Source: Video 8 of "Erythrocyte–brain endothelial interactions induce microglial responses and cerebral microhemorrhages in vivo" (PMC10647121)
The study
The authors treat mouse red blood cells (RBC) with the oxidative stressor tert-butylhydroperoxide (t-BHP), or with PBS as control, label them with the red membrane dye PKH26 and inject them intravenously into adult male Tie2-GFP mice. They then image brain vessels of the anaesthetised mice through a cranial window over the somatosensory cortex, at times from 1 h to 7 days after injection.

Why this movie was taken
It shows cortical capillaries 24 h after injection of t-BHP-treated RBC, and is the follow-up of Video 7, which was taken at 4 h. Green is GFP in the vessel endothelium; red is PKH26 on the injected RBC, so the animal's own RBC are unlabelled. Single panel, two-photon microscopy (920 nm excitation, 16x objective). The methods give 32 frames/s for high-resolution capillary recordings; that this file was recorded or plays at that rate is not stated. No clock or scale bar is visible.

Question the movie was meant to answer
Where are labelled RBC in these capillaries 24 h after injection, and do they move or stay in place during the recording?

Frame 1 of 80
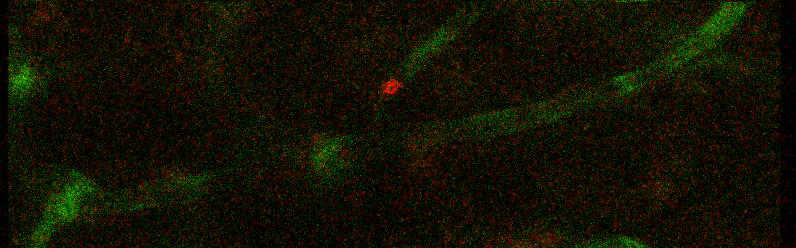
Cortical capillaries are tubes of thin endothelial cells, outlined here by Tie2-driven GFP, with lumens about as narrow as a red cell. Healthy RBC fold and slide through in single file, at about 1 mm/s on average in mouse cortex [PMC10362155]. From other work, t-BHP raises reactive oxygen species and exposes phosphatidylserine on RBC, and brain endothelium can engulf such cells [PMC8365766]; oxidised RBC are also stiffer, and many are cleared by spleen and liver macrophages. The experiment asks whether any remain in brain capillaries after 24 h, and whether they move.

The endothelium forms one long, gently curving capillary and parts of others, with dim stretches where vessels probably leave the thin optical section. Only one distinct PKH26-positive body stands out, where the GFP of a thin branch turns weak. Faint GFP goes on past it toward the long capillary, so it probably lies within the course of the branch rather than beyond its end. Its compact shape fits a membrane-labelled RBC, though a fragment, a phagocyte that has taken up labelled membrane, or a cell already engulfed by endothelium is possible. It is not drawn into a streak, which hints at slow or no movement, but one frame cannot establish arrest. The animal's own RBC are unlabelled, so flow around it is unseen.

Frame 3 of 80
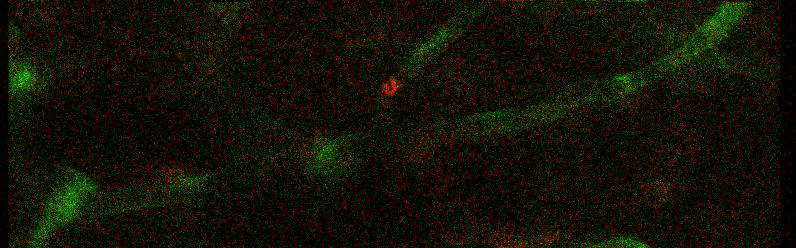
The PKH26-positive cell held its place in the thin branch through all three frames, which strengthens the case that it is retained rather than passing through. An RBC carried at ordinary capillary speed would cover several cell lengths in a tenth of a second, so at any plausible frame rate it should have moved or left. Three frames is still short, and a brief stall, which capillaries show even in healthy cortex, is not excluded.

Its label looks dim at the centre, as a lipid dye confined to the membrane of an intact cell could appear, but in so small an object three frames cannot tell a rim from noise, and I read no deformation. If it is an RBC in the lumen, stiffness or phosphatidylserine-mediated adhesion could hold it, but neither is visible here.

The faint PKH26-channel signal along the capillary on the far side flickers without forming a definite cell, so I would not count it as a second RBC.

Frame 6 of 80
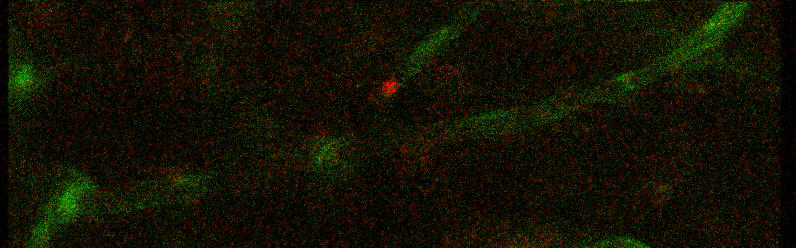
The PKH26-positive cell remains held in the thin branch through frame 6, with no net shift relative to the neighbouring endothelium, so retention still fits better than transit. No other distinct labelled cell enters or crosses the visible capillaries, which suggests that few treated RBC are circulating here, though very fast ones could be missed.

Its dim centre does not persist: the body looks filled in frame 4, patchy in frame 5 and compact in frame 6. Photon noise in so small an object explains this best, because the pattern changes from frame to frame while the cell stays put. The outline therefore cannot show an intact membrane, and a dye-laden fragment or phagocyte stays possible. The frames still cannot separate mechanical lodging from adhesion.

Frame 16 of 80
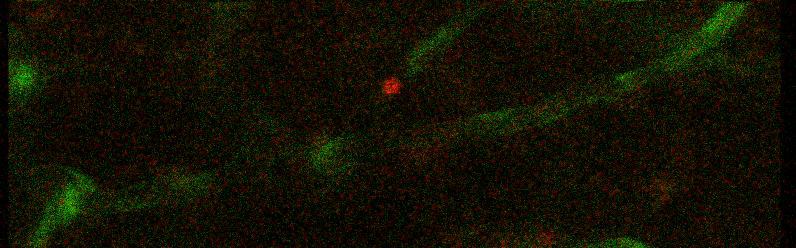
The PKH26-positive cell is still held in the thin branch through frame 16, with no net displacement along the vessel and no labelled cell arriving or leaving. If this was recorded at 32 frames/s, the hold now spans about half a second. An anaesthetised mouse heart beats several times in that period, so pulsatile pressure would not have dislodged it. That favours a firm hold, by wedging or adhesion, over slow drift, but a transient stall is still possible; in mouse cortex most stalls last less than about 8 s [PMC10495839].

Taken together, the frames so far show the branch's GFP-positive wall continuing past the cell and joining the long capillary near its start. The cell sits centred in this branch and is about as wide as it, whereas the long capillary is about one and a half times wider. A narrow tube filled across by one cell is what wedging needs, although the same picture would fit a cell adhering there or being wrapped by endothelium. Its outline changes at random between frames, which is noise rather than rocking.

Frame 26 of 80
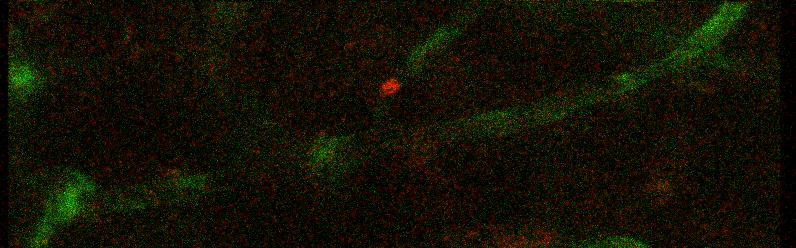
The PKH26-positive cell is still held in the thin branch through frame 26, with no stepwise slip, drift or release. At 32 frames/s this would be about 0.8 s of continuous hold, still well within the range of transient capillary stalls, so the evidence for retention is stronger but not decisive. Its outline flickers without progressing, so I see no deformation or squeezing forward.

The GFP trace just beyond the cell is steady, at the same weak level as before, and in line with the branch. The capillary therefore continues past the cell to the long vessel, which favours a position in the lumen.

Some diffuse PKH26-channel patches recur at fixed places, including one well away from the bright endothelium. They could be out-of-focus retained label or tissue autofluorescence, and they do not behave like RBC in flow.

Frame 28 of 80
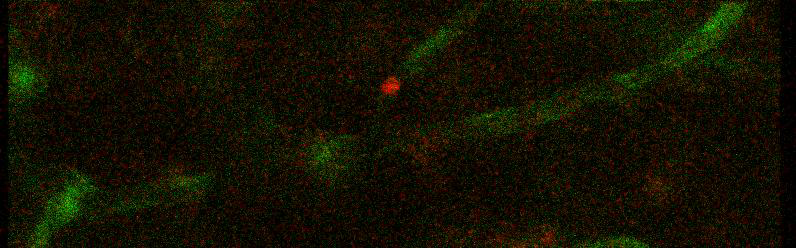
The PKH26-positive cell stays held in the thin branch through frame 28, with no slip or release. Two more frames add almost nothing to the duration of the hold. Its label looks filled again without the cell changing place, so this still reads as noise rather than deformation.

The branch's GFP-positive wall on either side of the cell is unchanged within noise. The capillary neither narrows nor widens measurably around the cell, so there is no sign that the vessel itself is acting to hold or free it.

The diffuse PKH26-channel patches recur in the same places. One near the lower vessel contains a brighter spot in frames 27 and 28, too faint to call a second retained RBC.

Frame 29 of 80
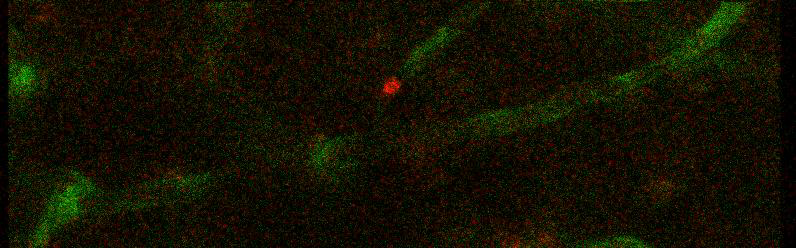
The PKH26-positive cell is still held in the thin branch, with no slip along the vessel axis and no labelled cell arriving or leaving. One more frame adds almost nothing to the duration of the hold, so a firm lodge and a long transient stall remain equally open.

The membrane label again looks slightly dimmer at the centre, one frame after it looked filled. A change that reverses this quickly while the cell stays put is not deformation.

The brighter spot I noted in the patch near the lower vessel has spread back into diffuse signal, which supports not counting it as a second retained RBC.

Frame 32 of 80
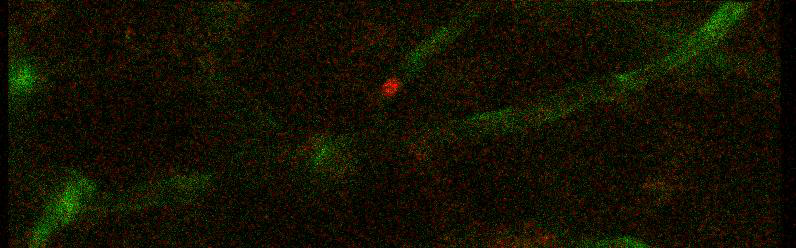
The PKH26-positive cell is still held in the thin branch through frame 32, with no slip in either direction and no labelled cell passing through the other capillaries. If the recording ran at 32 frames/s, the hold now reaches about one second, through several heartbeats, but a long transient stall is still not excluded.

The branch's GFP-positive wall on both sides of the cell stays at the same weak level through frames 30 to 32. The cell therefore remains a probable intraluminal lodge in a narrow capillary that joins the long one, with endothelial engulfment at the same spot not excluded.

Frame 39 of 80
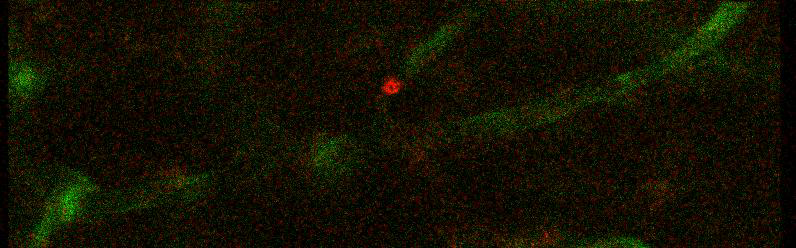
The PKH26-positive cell is still held in the thin branch through frame 39, without slip or release, and no labelled cell transits the other capillaries. At 32 frames/s the hold would now be about 1.2 s, which still does not separate stable lodging from a long stall.

Its label looks compact in some frames and dim-centred in others, with no memory from one frame to the next, so the rim is not evidence for an intact membrane. Size, compactness and strong PKH26 signal keep an RBC the most likely identity, but a phagocyte or fragment is not ruled out. A short tail of label on the side away from the branch's bright stretch in frame 34 is gone by frame 35, so I do not read it as the cell being squeezed forward or shedding membrane.

A diffuse PKH26-channel patch also recurs on the capillary at the far side. Its fixed place argues against a flowing RBC, leaving retained label or autofluorescence.

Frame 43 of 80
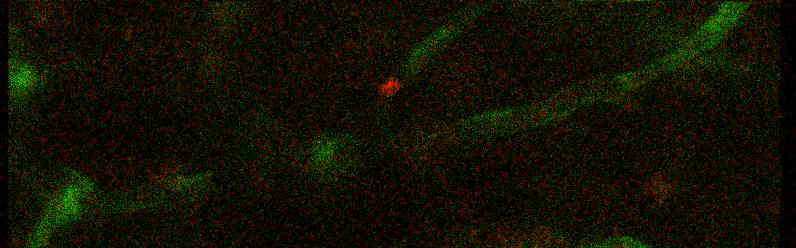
The PKH26-positive cell is still held in the thin branch through frame 43, with no slip or release, and no other labelled cell transits the visible capillaries. At 32 frames/s the hold would be about 1.3 s, so a long stall remains possible. Its total label is steady and its centre moves by only a small fraction of its width, so I read neither deformation nor a step along the vessel.

The diffuse patch away from the bright endothelium recurs in the same place and gives signal in both channels, in a ratio of nearly two to one, whereas the held cell's label outweighs the GFP channel about tenfold. That tilts my earlier choice between retained label and autofluorescence toward autofluorescence, perhaps from lipofuscin, though its source is only a guess. The held cell remains the only convincing candidate for a retained RBC.

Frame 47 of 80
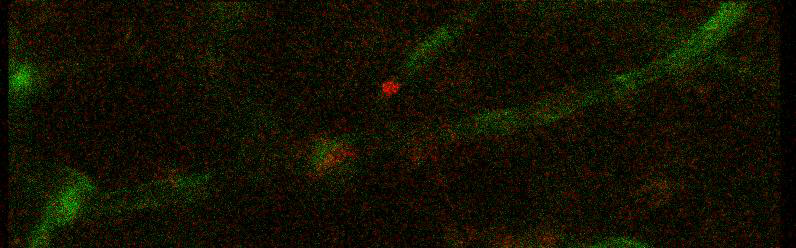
A second PKH26-positive object may have entered the plane in frame 47, the first sign here that labelled RBC could still be circulating at 24 h. Label appears abruptly on the GFP-positive endothelial profile nearest the held cell, in line with the long capillary. It was little above background there in frames 43 to 46. Its broken, smeared signal would fit an RBC moving during the scan, perhaps slightly out of focus, and it is far more diffuse than the held cell. One frame gives no direction or speed, and tissue motion bringing retained label or autofluorescence into focus could look similar, although the neighbouring endothelium barely shifts.

The held cell stays in the thin branch, now for about 1.5 s if recorded at 32 frames/s. Its label flickers at random without lasting deformation. If the newcomer is indeed passing, the nearby vessel is perfused, but that would not prove flow in the held cell's branch.

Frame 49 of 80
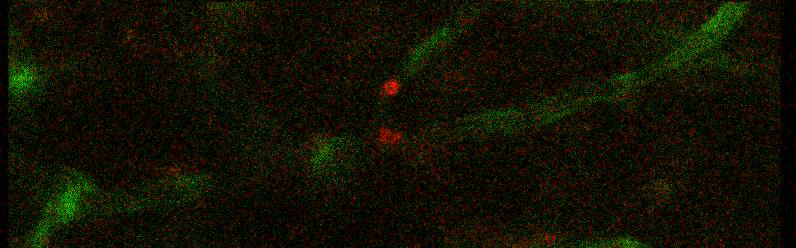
A second labelled RBC is moving through the capillary beside the held cell, so at least some PKH26-positive cells still circulate at 24 h. Its label leaves the GFP-positive profile where it appeared in frame 47 and advances in two similar steps toward the near end of the long capillary. Because the surrounding endothelium and the held cell stay put, the tissue motion I allowed for at frame 47 no longer explains it. Each step is about one and a half held-cell widths; if such a cell is about 6 µm wide and the rate is 32 frames/s, that is roughly 0.3 mm/s, within the usual capillary range. The label becomes more compact and stronger, probably as the cell rises into focus.

In frame 49 the RBC passes the mouth of the thin branch, whose faint wall joins this route a few cell widths from the held cell. The stretch it crosses has only a weak GFP-positive wall, yet it is perfused, so weak GFP around the held cell says little against its being in a lumen. The held cell stays fixed while its neighbour flows past the opening of its branch, which favours a local lodge or stall over general loss of flow.

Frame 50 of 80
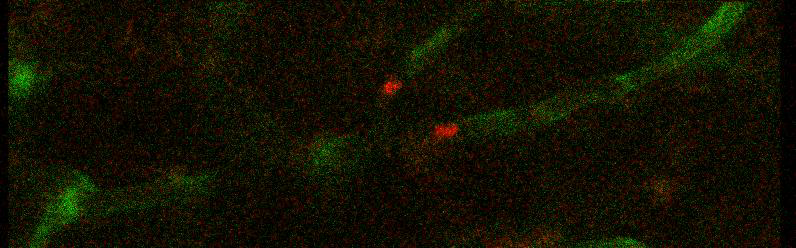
The second PKH26-positive RBC has reached the near end of the long GFP-positive capillary, so the stretch with weak visible wall is a perfused passage leading into that vessel. It advanced about three held-cell widths in one frame, against about one and a half in each earlier step. With the same assumptions (a 6 µm cell, 32 frames/s), that is roughly 0.6 mm/s. The apparent acceleration could be a pulse or a local change in flow, but the cell is also brighter and sharper, so part of its earlier path may have run through depth and made its speed look too low.

The RBC is now about twice as long as it is wide and lies along the vessel. A disc seen edge-on or a cell folding to travel in single file would both look like this, so it is not a measure of deformability.

The held cell has not moved. Two labelled cells at 24 h thus behave differently, one retained and one flowing.

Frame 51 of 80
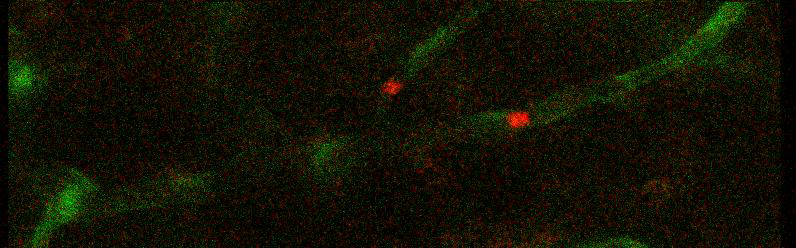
The second PKH26-positive RBC is now carried inside the long capillary, with GFP-positive endothelium both behind and ahead of it, which makes its intraluminal position much firmer than before. It travels in midstream and takes up roughly 60% of the vessel's visible width, as expected for single-file transit with room to spare, and shows no pause on entering. It advanced nearly four held-cell widths in one frame; with the same assumptions (a 6 µm cell, 32 frames/s) that is roughly 0.7 mm/s, near the mean reported for mouse cortical capillaries [PMC10362155]. Steps have lengthened since frame 47, through a real rise in flow or because the earlier path ran partly through depth.

The RBC is rounder and brighter here than at frame 50. Rotation or entry into focus would explain this, and real reshaping in flow is possible.

The held cell stays put in its branch, so this capillary's flow does not dislodge it. Its branch is also narrower, about as wide as the cell itself, so the same cell size leaves less clearance there.

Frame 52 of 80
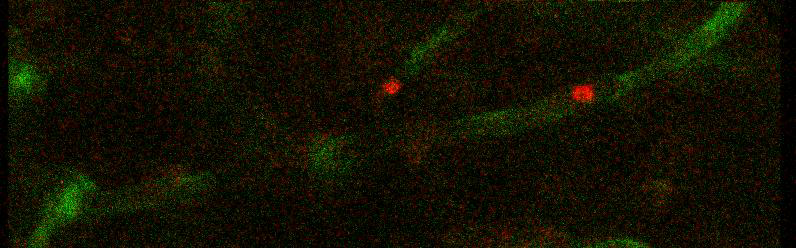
The second PKH26-positive RBC keeps travelling along the long capillary at an almost unchanged pace, about 3.7 held-cell widths in this frame. With the same assumptions (a 6 µm cell, 32 frames/s), that is again roughly 0.7 mm/s. The lengthening of its steps has therefore levelled off now that the RBC is within the visible vessel, which fits the idea that part of its slower approach ran through depth, though a brief rise in flow is not excluded.

The RBC stays compact, without a streak, at this pace, so the smeared label at frame 47 was more likely defocus than movement during the scan. It follows the vessel's bend close to the middle of the tube, between two faint GFP-positive walls, and its undiminished pace argues against adhesion there.

The held cell remains fixed in the thin branch, so retention and free flow still coexist.

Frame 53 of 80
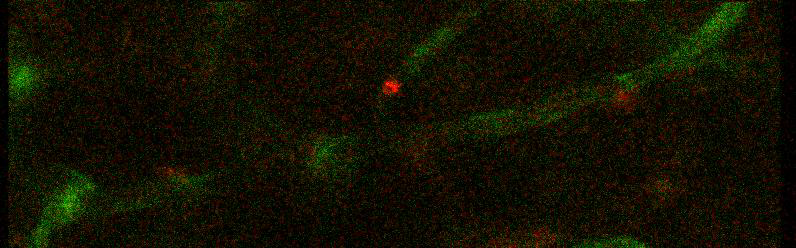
The flowing RBC is probably leaving the focal plane near the point where the long capillary turns toward its brighter, upper stretch. Its PKH26 label drops abruptly from a bright, compact body to a dim, diffuse patch beside a spot of GFP-positive endothelium. Its visible advance also falls to about two held-cell widths, or roughly 0.4 mm/s with the same assumptions (a 6 µm cell, 32 frames/s). Dimming and a shorter step together suggest travel through depth more than braking or adhesion, although real slowing at the bend or at a branch point is possible.

The label lies on the lower side of the GFP spot, off the line of the vessel's upward continuation. The RBC may therefore be entering an unresolved branch that dives out of the section, but one dim frame cannot establish its route. Such sudden loss of signal is not lysis or loss of dye.

The held cell remains fixed in the thin branch.

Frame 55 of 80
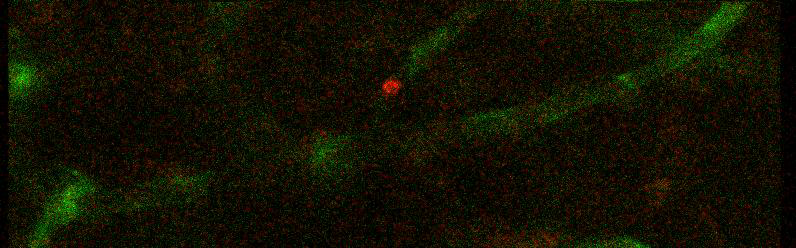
The second PKH26-positive RBC has left the imaged section: its label is gone from the bend by frame 54 and does not return in frame 55. A cell that had braked or adhered at the depth where it was last seen should still be there, so an onward exit through depth fits better, although arrest just below the section cannot be seen.

At its earlier pace, the RBC would have needed about two frames to cross the bright upper stretch of the long capillary. No labelled cell appears there, which strengthens the idea that it took an unresolved branch at the bend. The 4 h recording of these same vessels agrees: a flowing labelled RBC was lost near this bend then too, while another sat fixed just beyond it. The visible passage here lasted frames 47 to 53, about 0.2 s if recorded at 32 frames/s.

The held cell has not shifted. It has outlasted its neighbour's entire visible transit, so the contrast is now between one cell that passed freely and one that stayed, with wedging, adhesion and a long stall all still possible.

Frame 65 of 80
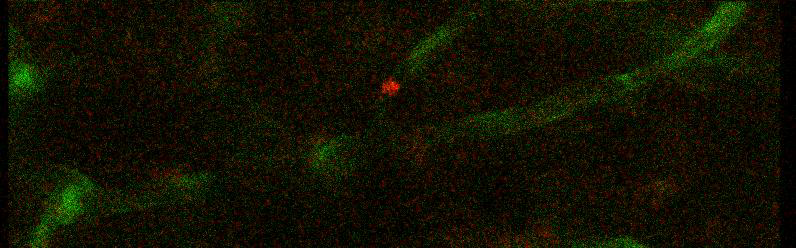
The PKH26-positive cell remains held in the thin branch through frame 65, with no slip or release; at 32 frames/s the hold would now be about two seconds. That still does not exclude a long stall, and wedging and adhesion remain indistinguishable. Its label varies between frames only as noise would make it, with no loss of brightness, so I read neither deformation nor shedding of membrane.

The faint GFP-positive wall on the cell's far side is as steady as before and leads to the route the second RBC took. The held cell thus sits in a side branch a few cell widths from a perfused vessel, where pressure at one end at least is probably maintained.

No second transit is visible, so labelled cells are sparse here at 24 h. This does not mean flow has stopped, because the animal's own RBC are unlabelled. A diffuse PKH26-channel patch persists near the start of the long capillary, too indistinct to call a retained RBC.

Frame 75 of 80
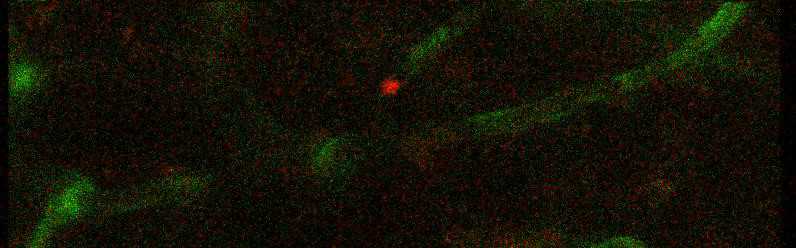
The PKH26-positive cell stays held in the thin branch through frame 75, with no slip or release. At 32 frames/s the hold would now be about 2.3 s, so arrest gains a little over a brief stall, but a long stall, wedging and adhesion all remain open. Its label keeps flickering at random around an unchanged average.

No second labelled RBC crosses the long capillary. A transit like the earlier one, lasting about seven frames, should have shown, so passages of labelled cells are rare here, while unlabelled flow stays unseen.

The weak GFP on the cell's far side keeps its level, so the branch still continues past the cell. The diffuse PKH26-channel patch near the start of the long capillary neither strengthens, condenses nor advances, which fits out-of-focus label or autofluorescence better than a flowing RBC.

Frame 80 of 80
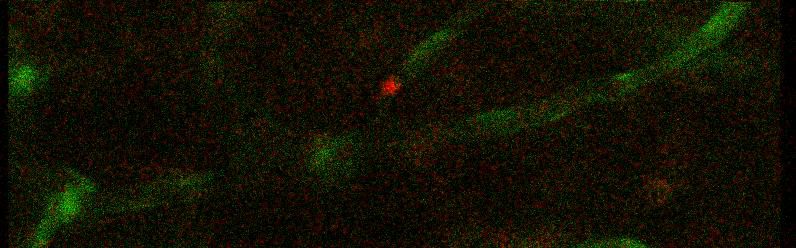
The PKH26-positive cell is still held in the thin branch in the final frame, so it stayed in place for the whole recording, about 2.5 s if taken at 32 frames/s. It never slips, and no further labelled cell enters the visible capillaries.

At 24 h, then, this small field shows one retained cell and one that flowed past the mouth of its branch. Since that neighbour was perfused, a local hold explains the contrast better than general loss of flow. The branch is about as wide as the cell, so wedging is plausible, and phosphatidylserine-mediated adhesion could add to it, but neither is shown. Brain endothelium can also engulf t-BHP-treated RBC [PMC8365766], and a cell in the course of the branch could be in the lumen or already within the wall.

This recording cannot say when the cell lodged. At 4 h a labelled cell was also held in this same branch, but nearer the junction by roughly one and a half cell widths, so it either shifted outward or was replaced; the cell held near the bend at 4 h is gone. A PBS-treated RBC can also stay put for more than half of a recording of this length and then leave, so the hold alone does not prove lasting arrest.

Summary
Cortical capillaries carry RBC in single file through endothelial tubes about as narrow as the cells, so a stiff or sticky RBC can lodge while neighbouring branches stay perfused. Here, 24 h after injection, Tie2-GFP endothelium outlines one long capillary and a thin branch that joins it near its start. One compact PKH26-positive cell, probably an RBC, stayed in this branch from frame 1 to frame 80 (about 2.5 s if recorded at 32 frames/s). The branch's weak GFP-positive wall continues on both sides of the cell, and the branch is about as wide as the cell, while the long capillary is about one and a half times wider. The cell's outline flickered only as noise would make it, without slip, deformation or loss of label.

A second labelled cell appeared at a nearby GFP-positive profile in frame 47, passed the mouth of the branch in frame 49 and entered the long capillary by frames 50–51. It moved at roughly 0.3–0.7 mm/s, assuming a 6 µm cell and 32 frames/s, then dimmed at the bend in frame 53 and was gone by frame 54, probably out of the optical section. The held cell did not respond. Wedging and adhesion could each explain the hold; the narrow branch makes wedging plausible, but neither is shown.

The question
At 24 h, one labelled cell stayed in place in the thin branch throughout (frames 1–80), and another flowed through the neighbouring capillary (frames 47–53, clearest in 50–52). Labelled RBC therefore both remain locally and still circulate, though only one transit occurred.

The flowing cell's position in a lumen is well supported. The held cell lies in the course of its branch, most likely in the lumen, but endothelial engulfment [PMC8365766], a phagocyte or a dye-laden fragment is not excluded. About 2.5 s cannot separate lasting arrest from a stall, since most cortical stalls last under about 8 s [PMC10495839]. In the study's own PBS recording at 1 h, labelled cells stayed put for more than half of a recording of the same length and then left. The PBS recording at 24 h shows many cells in flow and none held throughout, which points the same way as an effect of t-BHP, but it is another field and proves nothing alone.

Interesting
First, the same branch held a labelled cell at 4 h too, nearer the junction by about one and a half cell widths, while another cell held near the bend at 4 h was gone by 24 h. The branch may be a repeated site of lodging, or one cell may have crept outward over 20 h. The displacement is clear, the choice between these is not. Imaging at short intervals with a plasma dye, compared with PBS-treated RBC and phosphatidylserine blockade, would test persistence, branch flow and adhesion.

Second, the flowing RBC came from a GFP-positive profile and vanished at the bend; at 4 h one labelled RBC took the same route and was lost near the same bend, and another ran from the profile the opposite way. The profile is therefore probably a vessel rising through the section and supplying both sides, with an unresolved exit at the bend. I am fairly confident of this; a z-stack with plasma dye would trace both routes.

Third, diffuse PKH26-channel patches recur at fixed places. The one away from bright endothelium also gives clear signal in the GFP channel, which the flowing PKH26-labelled cell does not, so autofluorescence fits better than pure label. Confidence is moderate. Uninjected controls, spectral imaging and staining for microglia or perivascular macrophages would test it.

